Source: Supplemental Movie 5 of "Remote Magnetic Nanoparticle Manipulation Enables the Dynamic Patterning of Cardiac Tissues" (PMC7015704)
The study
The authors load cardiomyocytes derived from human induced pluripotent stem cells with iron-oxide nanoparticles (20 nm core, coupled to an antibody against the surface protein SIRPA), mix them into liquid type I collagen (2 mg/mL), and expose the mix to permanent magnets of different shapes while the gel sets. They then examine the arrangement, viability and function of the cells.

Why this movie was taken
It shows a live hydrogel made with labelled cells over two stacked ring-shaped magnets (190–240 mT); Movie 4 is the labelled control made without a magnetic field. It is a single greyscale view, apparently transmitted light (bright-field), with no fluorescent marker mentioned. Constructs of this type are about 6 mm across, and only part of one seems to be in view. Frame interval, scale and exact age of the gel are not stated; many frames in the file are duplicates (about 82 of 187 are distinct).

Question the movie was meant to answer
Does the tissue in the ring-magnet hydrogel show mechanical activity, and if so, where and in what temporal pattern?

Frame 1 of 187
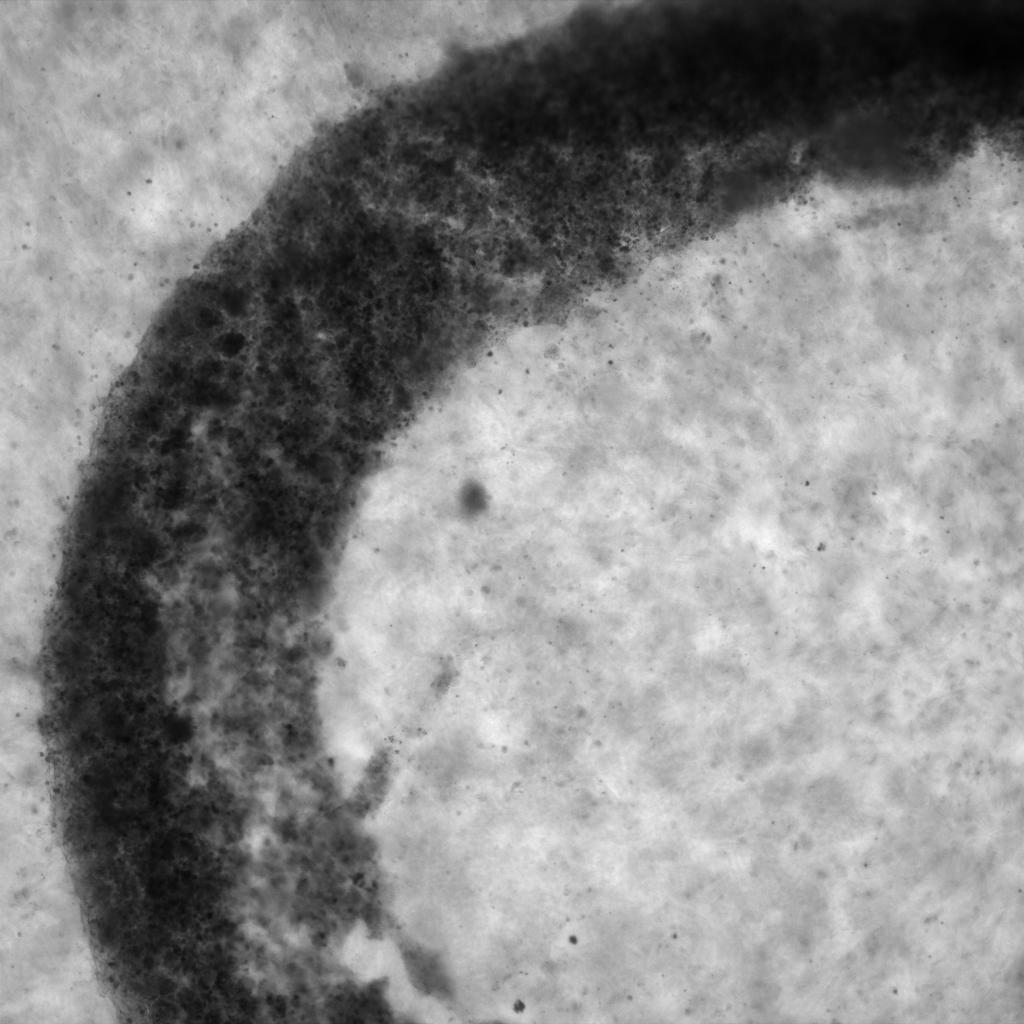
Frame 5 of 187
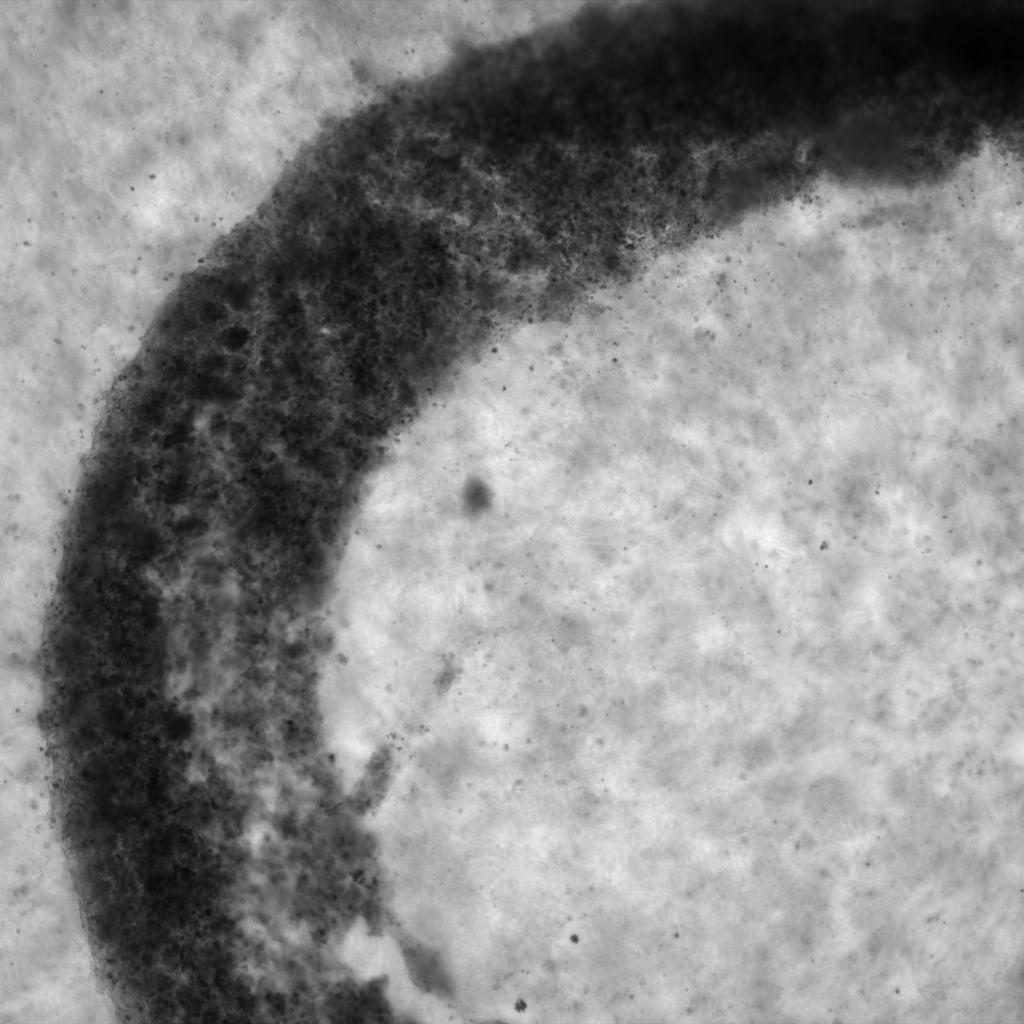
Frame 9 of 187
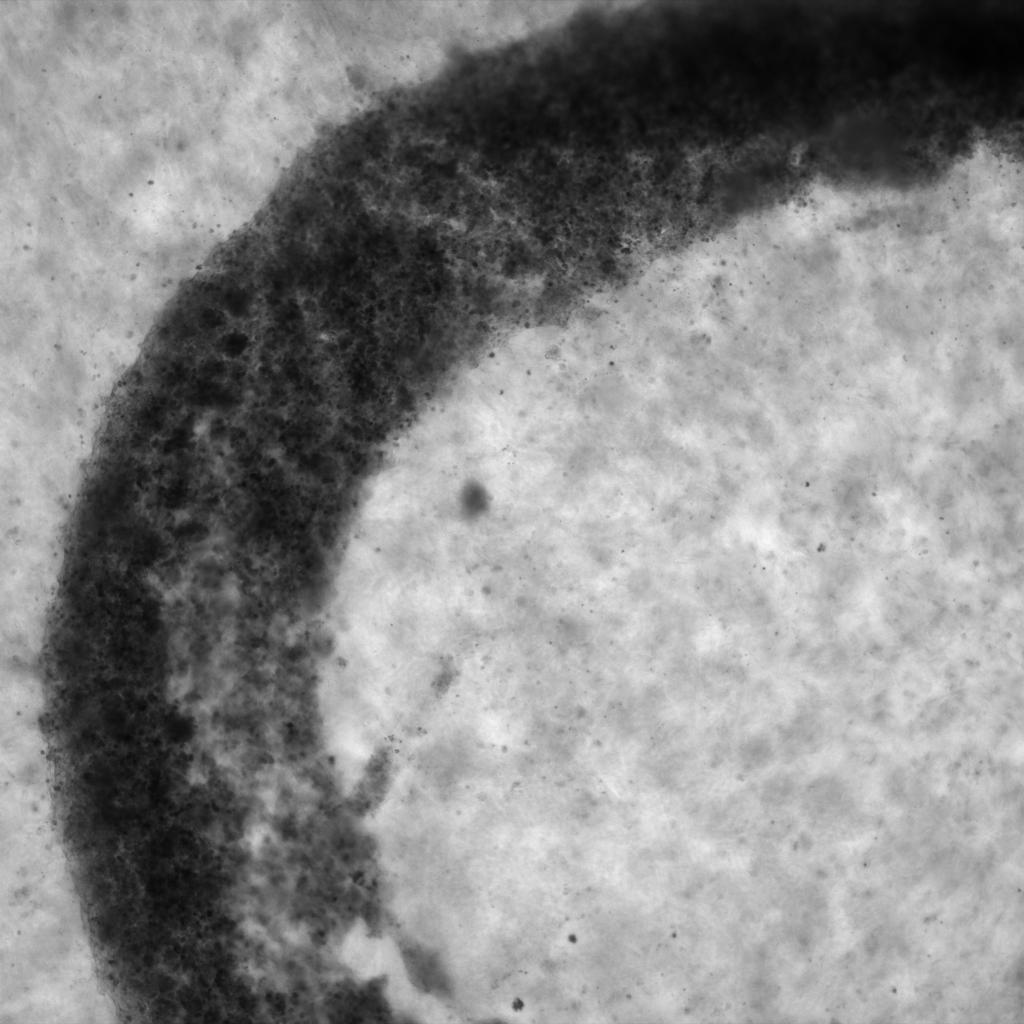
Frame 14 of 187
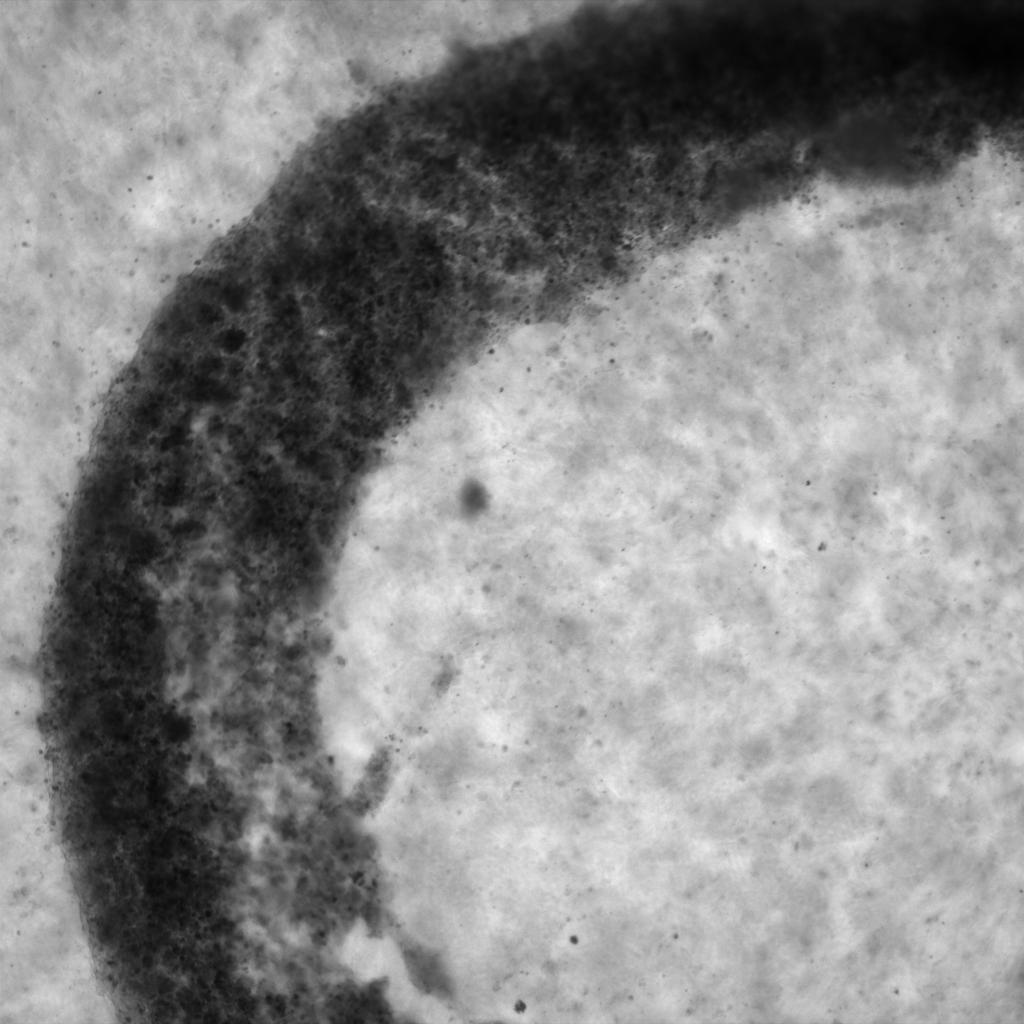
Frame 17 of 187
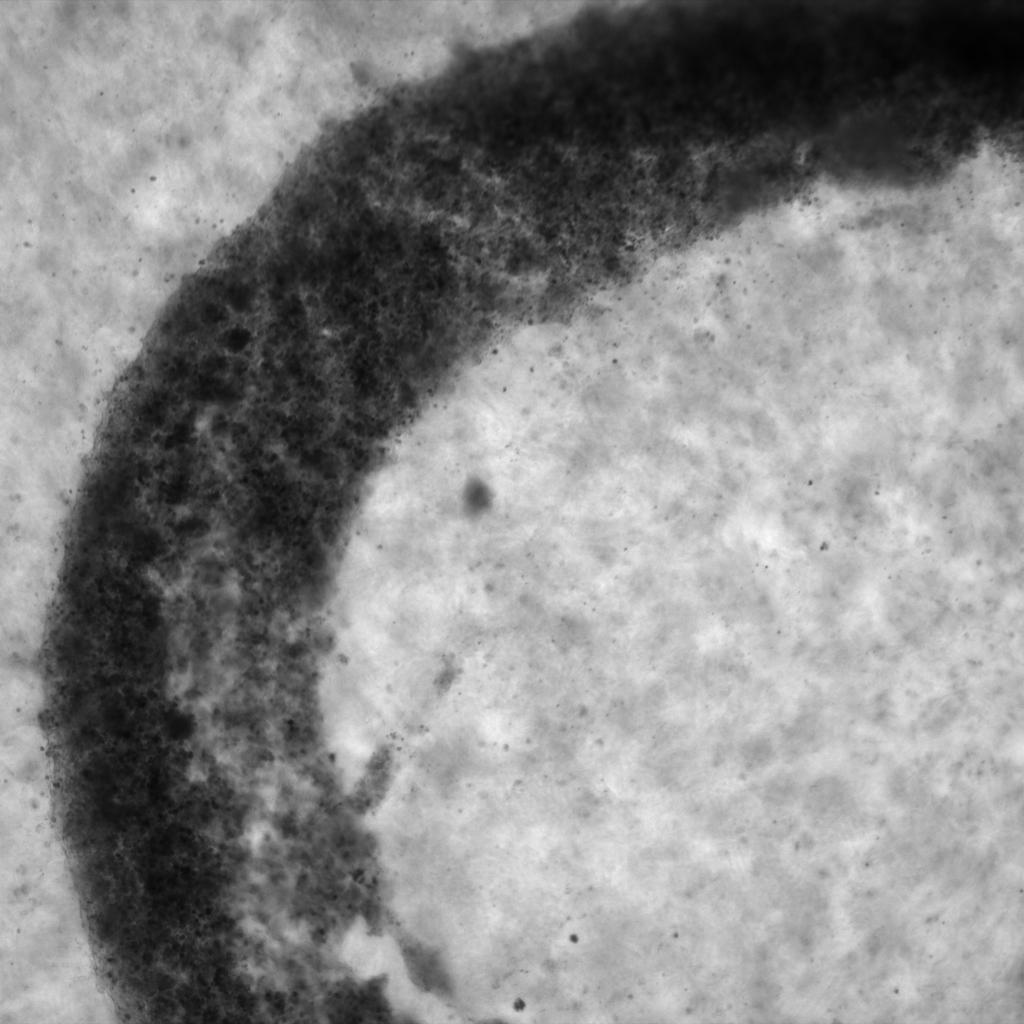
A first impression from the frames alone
The slope of beat phase against angle can test for an impulse circulating round the ring. Seen: the beat is continuous, regular (about 10.6 movie frames) and delayed by some 16% of a cycle from upper arc to lower arm. Inference: an impulse going once round at uniform speed must lose exactly one cycle per turn, so the delay as a fraction of the cycle should equal the angle between the measured patches as a fraction of the circle. The notes relate the delay to about a third of the ring, which would be too fast for uniform single-wave re-entry; but the centres of the upper-arc and lower-arm patches look closer than that, perhaps about a sixth of the circle, in which case the delay would match re-entry. The answer therefore depends on geometry not yet measured. Known from other work cited in the notes: iPSC-cardiomyocyte rings can sustain circulating waves. A focal pacemaker out of view remains equally possible.

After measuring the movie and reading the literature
Beat delay along heart-cell ring cannot prove circulation
In one ring of human heart cells the contraction sweeps along the visible arc with roughly the delay a circulating impulse would give, but the one unpatterned gel filmed for comparison also has a travelling contraction of similar size, so this delay alone cannot show whether an impulse runs round the ring.

The tests that would decide this, a map of the whole ring, a cut or a timed stimulus, cannot be run on this movie, and there is only one ring. What follows is narrower.

The ring of human cardiomyocytes beats without pause, once every 10.58 frames over 17 beats. All 187 frames are distinct. A circle fitted to the outer edge shows that the visible arc is about 0.40 of a turn.

The upper arc shortens first and the lower arm last. Displacement lags by 0.17 cycle down to 155 degrees, matching the first reader's 16%. Strain, a better measure of local shortening, lags more: 0.22 to 0.29 cycle between 285 and 175 degrees (0.306 turn). The slope is 0.77-0.79, 0.94-0.98 or 1.07 cycle per turn depending on flow method and strain type. Synthetic movies show that the method recovers a circulating wave as 0.87-0.95 and does not turn synchronous contraction into a gradual slope. So the conjecture that the delay may match one cycle per turn holds over this part of the arc.

Several measurements go against uniform circulation. Over the wider arc the slope is about 0.6 and for displacement 0.40, and the delay flattens in the lower arm. Below 170 degrees the method is biased, so no collision can be claimed.

Nor is the slope a specific test. The one unpatterned gel, which has no loop, also shows a travelling contraction, 0.32 cycle per 1000 px against 0.19-0.26 along the ring, at 10.11 frames per beat. The ring's arc fits fully on that gel in 2 of 8 orientations. Slopes there are -1.53 and +1.03 by circumferential strain, -1.14 and +0.71 by area strain. These profiles reverse at one end and are less one-directional than the ring's, so they show that a slope near one can occur without a loop, not that it is common. A simple elastic-ring model with a focal source at the upper right also fits the ring, with total delays from 0.04 to 0.78 cycle.

I favour spread from a source out of view (0.55), with circulation a real possibility (0.33): published rings with circulating waves also beat without long rests (PMC7070090). The comparison of the two movies assumes equal frame interval and magnification, which the paper does not state.

The paper calls both movies synchronous and reports no timing. Pacemaker-driven and re-entrant rings are both known (PMC6946709, PMC7031392). What is left is modest: in one ring and one control, 'synchronous' hides a delay of about a quarter of a cycle. The cause is untested.

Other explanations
(1) One impulse circulating round the ring, about 0.33. For: strain slope close to one over 285-175 degrees (0.77-1.07); delay more one-directional than in either full control placement; regular beating without rest, as in published re-entrant rings (PMC7070090). Against: plateau below about 195 degrees; slope about 0.6 over the wider window and 0.40 for displacement, where a synthetic uniform wave gave 0.87 and 1.0; uniform re-entry fits the model worse (rms 0.025 v 0.009-0.011, but the focal model has more free parameters); nearly the same period in frames in a gel with no ring. Varying local speed could rescue it, and a spiral in the control is not excluded. (2) Near-synchronous activation with the delay made mainly by passive mechanics, about 0.12. For: the elastic model allows a total delay as small as 0.04 cycle. Against: exactly simultaneous contraction gives flips, not a slope; viscoelastic lag not modelled. (3) Artefact (drift, lighting, replay): rejected; frames distinct, motion differs by region, strain is unaffected by rigid shift (established).

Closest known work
Nearest: PMC7070090 (opened, passages): hiPSC-cardiomyocyte rings with spontaneous re-entrant waves by calcium imaging; one-wave rings 2.40 Hz, about 2 cm/s for wave groups, without long rests; no-wave rings 0.21 Hz. Same: iPSC-cardiomyocyte ring, continuous regular beating. Differs: whole ring mapped, calcium, formed round a pillar. PMC7031392 (opened, passages): model of those rings with the travel-time relation and one to three waves depending on diameter. PMC6946709 (opened, passages): collagen ring tissues, optically mapped; ventricular rings driven from a primary pacemaker region, most atrial rings re-entrant, so both rivals are known. PMC10850789 and PMC13492994: search hits, not opened. Left as new: only that the contraction in one magnet-shaped ring, and in its control, is delayed by about a quarter cycle across the view although described as synchronous.

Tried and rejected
Polynomial strain fits: slope depended on polynomial order, 0.61-0.80, replaced by local sector fits. Radial strain at band edges: mixed with surrounding gel. Lower arm below 170 degrees: biased in the synthetic test, so no collision is claimed. First flow script gave no output; redone at half resolution. Claim that the control slope of +1.03 alone shows chance agreement: narrowed, because that profile reverses and has one very weak sector; checked with area strain. Frame replay: none by hash; highest noise correlation 0.70 is between frames 11 apart, about one beat, consistent with residual tissue texture. Speed in cm/s not given: no frame rate or stated scale.

